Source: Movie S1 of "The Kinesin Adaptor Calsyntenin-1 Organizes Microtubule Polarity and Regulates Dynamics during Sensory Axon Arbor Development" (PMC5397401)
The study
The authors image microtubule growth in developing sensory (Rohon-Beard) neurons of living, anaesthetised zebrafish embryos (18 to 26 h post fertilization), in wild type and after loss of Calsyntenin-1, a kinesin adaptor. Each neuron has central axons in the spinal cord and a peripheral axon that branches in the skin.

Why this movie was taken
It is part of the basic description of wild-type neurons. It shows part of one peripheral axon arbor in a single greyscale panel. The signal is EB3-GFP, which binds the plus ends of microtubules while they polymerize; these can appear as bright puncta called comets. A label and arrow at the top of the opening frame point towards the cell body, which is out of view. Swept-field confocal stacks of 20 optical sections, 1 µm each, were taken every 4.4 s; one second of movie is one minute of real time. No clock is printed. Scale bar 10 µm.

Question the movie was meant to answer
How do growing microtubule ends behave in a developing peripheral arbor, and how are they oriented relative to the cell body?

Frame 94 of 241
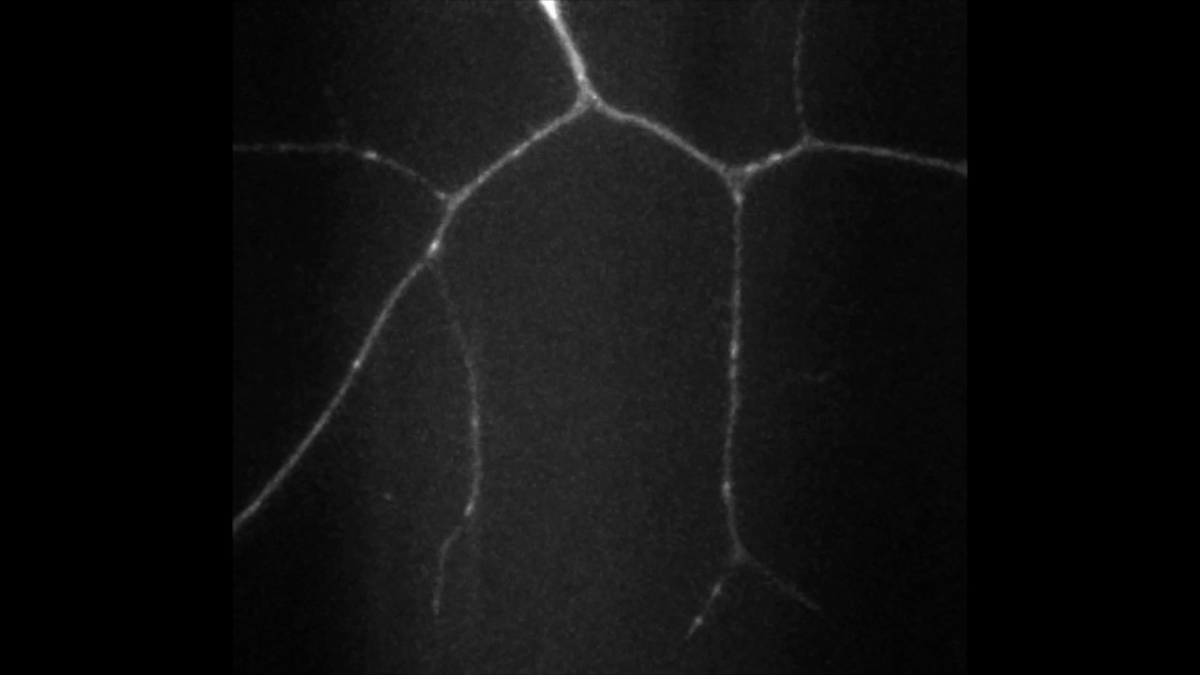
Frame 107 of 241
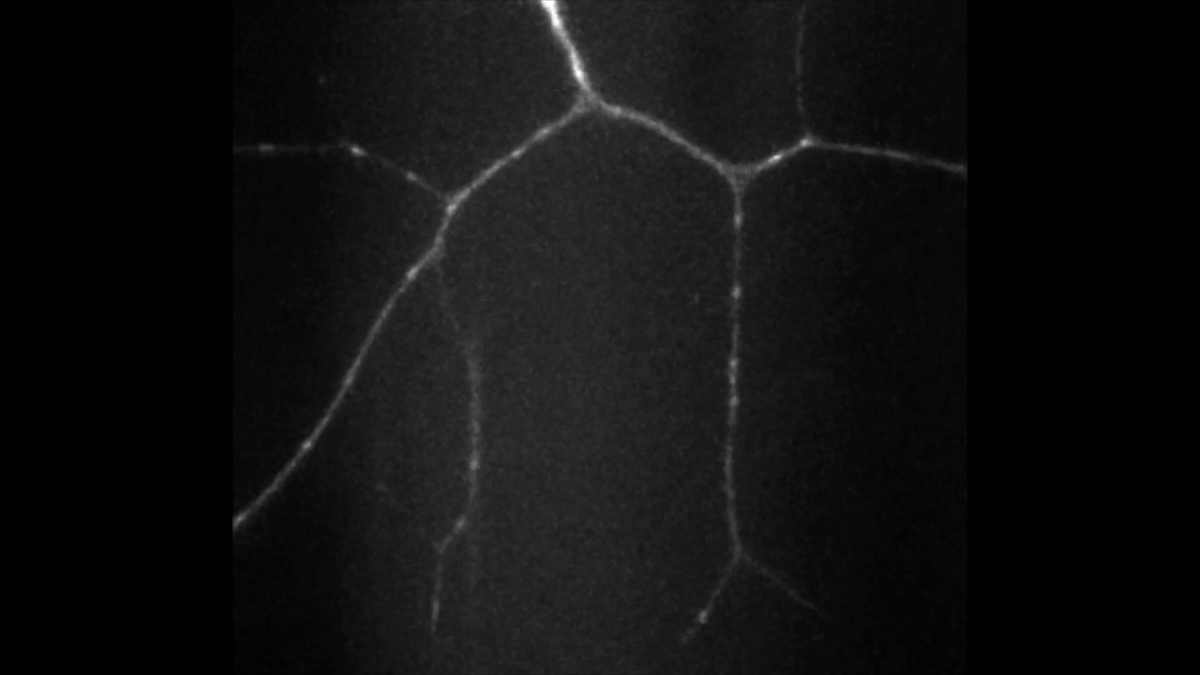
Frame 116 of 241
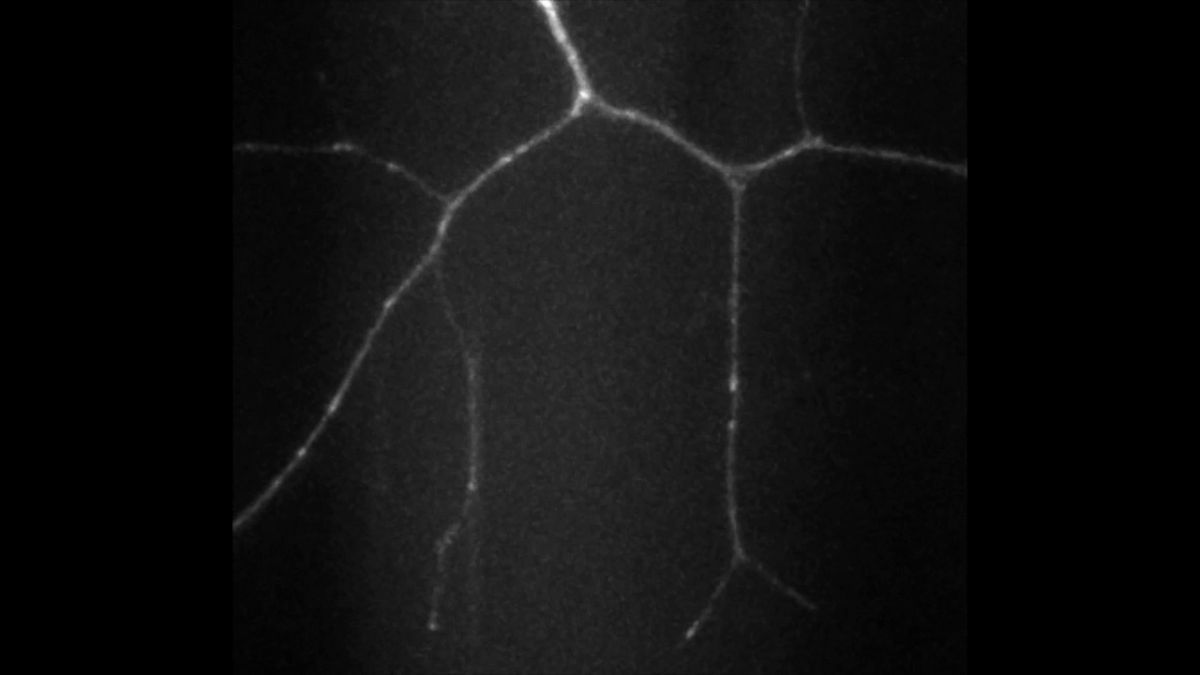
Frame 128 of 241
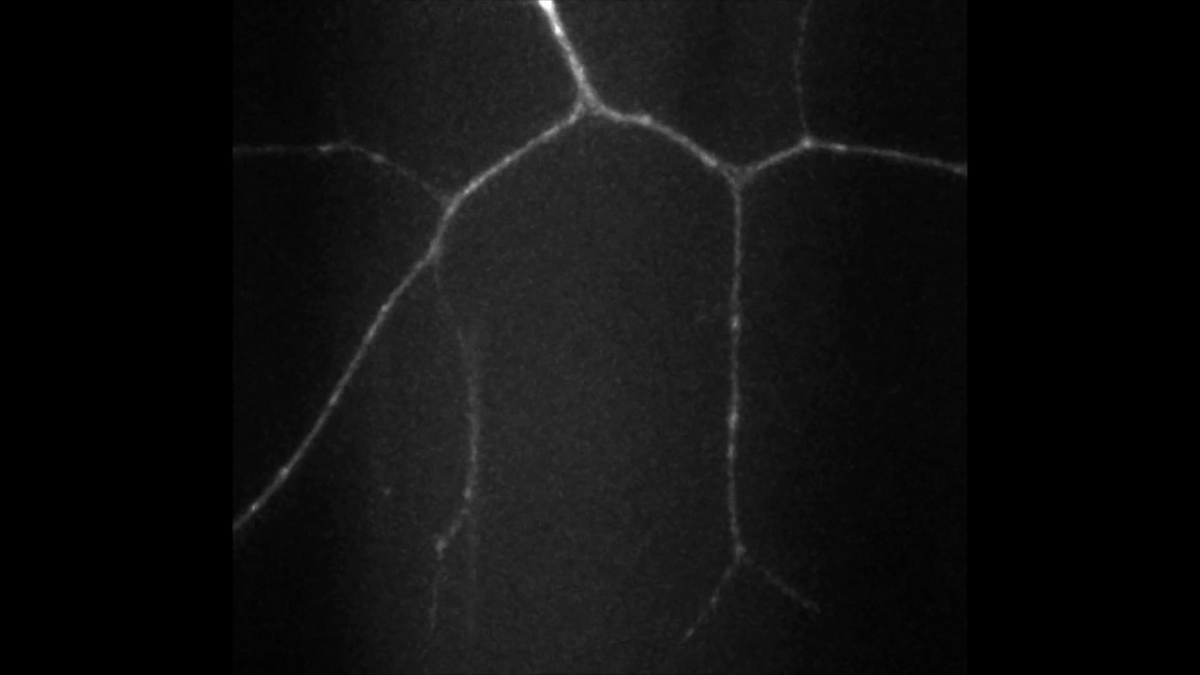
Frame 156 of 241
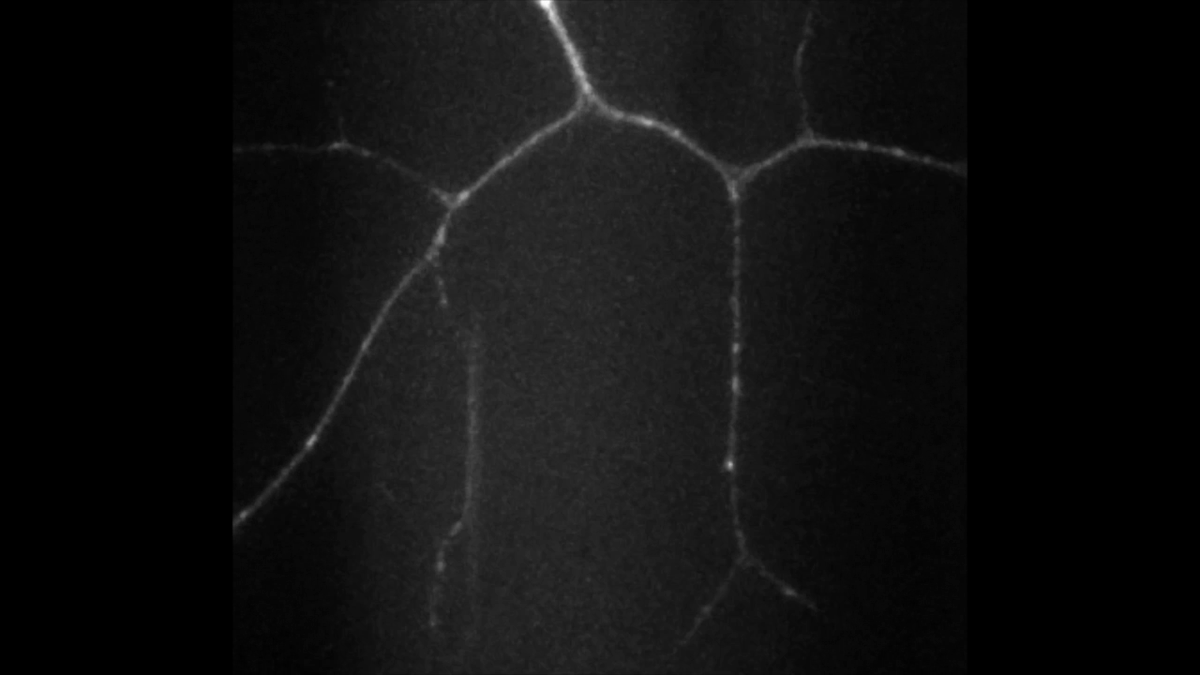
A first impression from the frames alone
Two inward-growing ends start from nearly the same stretch, minutes apart. Seen: one comet climbs toward the cell body in frames 88-107 and another in frames 222-231, both first appearing just short of the distal fork in a process where other comets run outward. Established: EB3 follows the growing plus end, so these microtubules have their plus ends toward the cell body. Inference: one long-lived reversed microtubule may be rescued twice, or the fork may nucleate microtubules in either direction. A site that keeps producing reversed growth would be more specific than randomly scattered polarity errors.

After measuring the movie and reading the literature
Two reversed microtubule growths started near one fork
In one branch of one living zebrafish sensory neuron, two microtubule ends grew backwards toward the cell body, starting minutes apart from nearly the same stretch just short of a fork, but two events cannot show that the spot is special.

The first reader was right about what the movie shows, but the meaning cannot be tested with these files. In the right-hand vertical shaft nearly every growing microtubule end runs outward; two run toward the cell body. After removing frozen title frames and held duplicates, 100 real stacks remain. The first inward comet is clear from frame 90, faint from 88, and climbs 3.3 um at 5.6 um/min until about frame 107. The second appears at frame 222 and climbs at least 2.2 um at 6.4 um/min before meeting an outward comet. Their starts are 0.55 um and a little over four minutes apart, 4.8 and 4.3 um short of the fork; drift is smaller than this. Used as templates, each run's best match elsewhere in the shaft is the other, and a scan finds no third.

EB3 sits on growing plus ends, so these microtubules point the wrong way for an axon; that is established. The paper already reports about 4% such comets in wild-type peripheral axons at similar speed, and plots their distance from the next branch point: 46% within 10 um, but a mean of 20.3 um, so no strong wild-type preference for forks. Fig. 1D' is the kymograph of this very shaft, and both reversed streaks are visible in it, unmarked. It supports the runs, but weakens the 'same point' claim: there the first streak's visible start is about 2.3 um from the second's, because its first stacks are faint.

What the paper does not ask is whether one place keeps launching reversed growth. Two random starts would agree within 0.55 um with probability 0.03, or within 2.3 um about 0.12. Both figures are post hoc, for two events in one of about nine processes. In the left arm only 1 of 3 other reversed candidates begins next to a branch point. The other two movies contain reversed comets but come from Clstn-1-deficient embryos, and one clear run in movie S2 starts away from any visible branch. 

A single reversed microtubule rescued twice, a nucleator near the fork, and two unrelated reversed microtubules all fit. EB3 is silent while a microtubule pauses or shrinks, and there is no nucleation marker. I favour two ordinary reversed runs, in a stretch at most mildly prone to them. Start-to-start distances across many wild-type arbors would decide whether sites recur; a tubulin label would show whether one microtubule links the runs.

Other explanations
1. One long-lived reversed microtubule rescued twice (about 0.17). For: close starts, no other reversed run in the shaft. Against: nothing links the runs; EB3 does not mark shrinking or paused microtubules, R1 simply fades at about 27.4 um, and R2's end is hidden by a crossing. Not testable here.
2. A local nucleating site near the fork (about 0.13). For: branch-point nucleation is established in fly dendrites. Against: 2 of 2 starts lie 4-5 um short of the fork, not in it; wild-type origins in the paper average 20.3 um from the branch point (n = 13); no nucleation marker; a paired outward birth at the site was not shown.
3. Outward comets joined by eye or aliasing (below 0.03). Against: steady reverse slope over 9 and 6 stacks, template specificity, both streaks in the authors' own kymograph.
4. Transported EB3-bearing particle (about 0.02). Against: comet-like speed and brightness; not excluded by a second marker.
5. Drift making different sites agree: excluded beyond about 0.2 um along the shaft.

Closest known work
Nearest, opened: PMC5397401 (source): same neuron, same kymograph, same distance-to-branch measure. Left as new: only that 2 of 2 reversed runs in this shaft start in nearly the same stretch; the paper does not discuss it and finds wild-type origins spread out on average.
PMC7067398 (opened at passages): branch-point nucleation read out as new EB1 comets in fly dendrites; dendrite, with markers.
PMC4947180 (opened at passages): augmin loss raises retrograde comets in cultured hippocampal axons; no site recurrence in the passages read.
PMC9550224 (opened at passages): reversed microtubules, catastrophe and templating in fly axons; no repeated-site claim in the passages read.
Abstract only: PMC11703082 (Wnt and nucleation sites at fly dendrite branch points), PMC7375809 (growth-cone organizing centre in worm dendrites), PMC9596160 (KLC4 in zebrafish sensory arbors; not checked for comet origins).

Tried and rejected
Frozen title and duplicate frames were removed. Eye-joined outward comets: rejected by templates and the published kymograph. Drift: about 0.2 um along the shaft. The first detector gave many false reversed hits from crossing comets and was replaced; its R2 score was not outstanding. A possible third weak reversed streak near 30 um, stacks 14-18, was too faint to count. Origin inside the fork or a daughter branch: no continuation in kymographs through the fork. A side process at the site: none seen in the mean image. Searches for recurrent reversed-growth sites in axons found no match; this is a limited search of titles and abstracts.

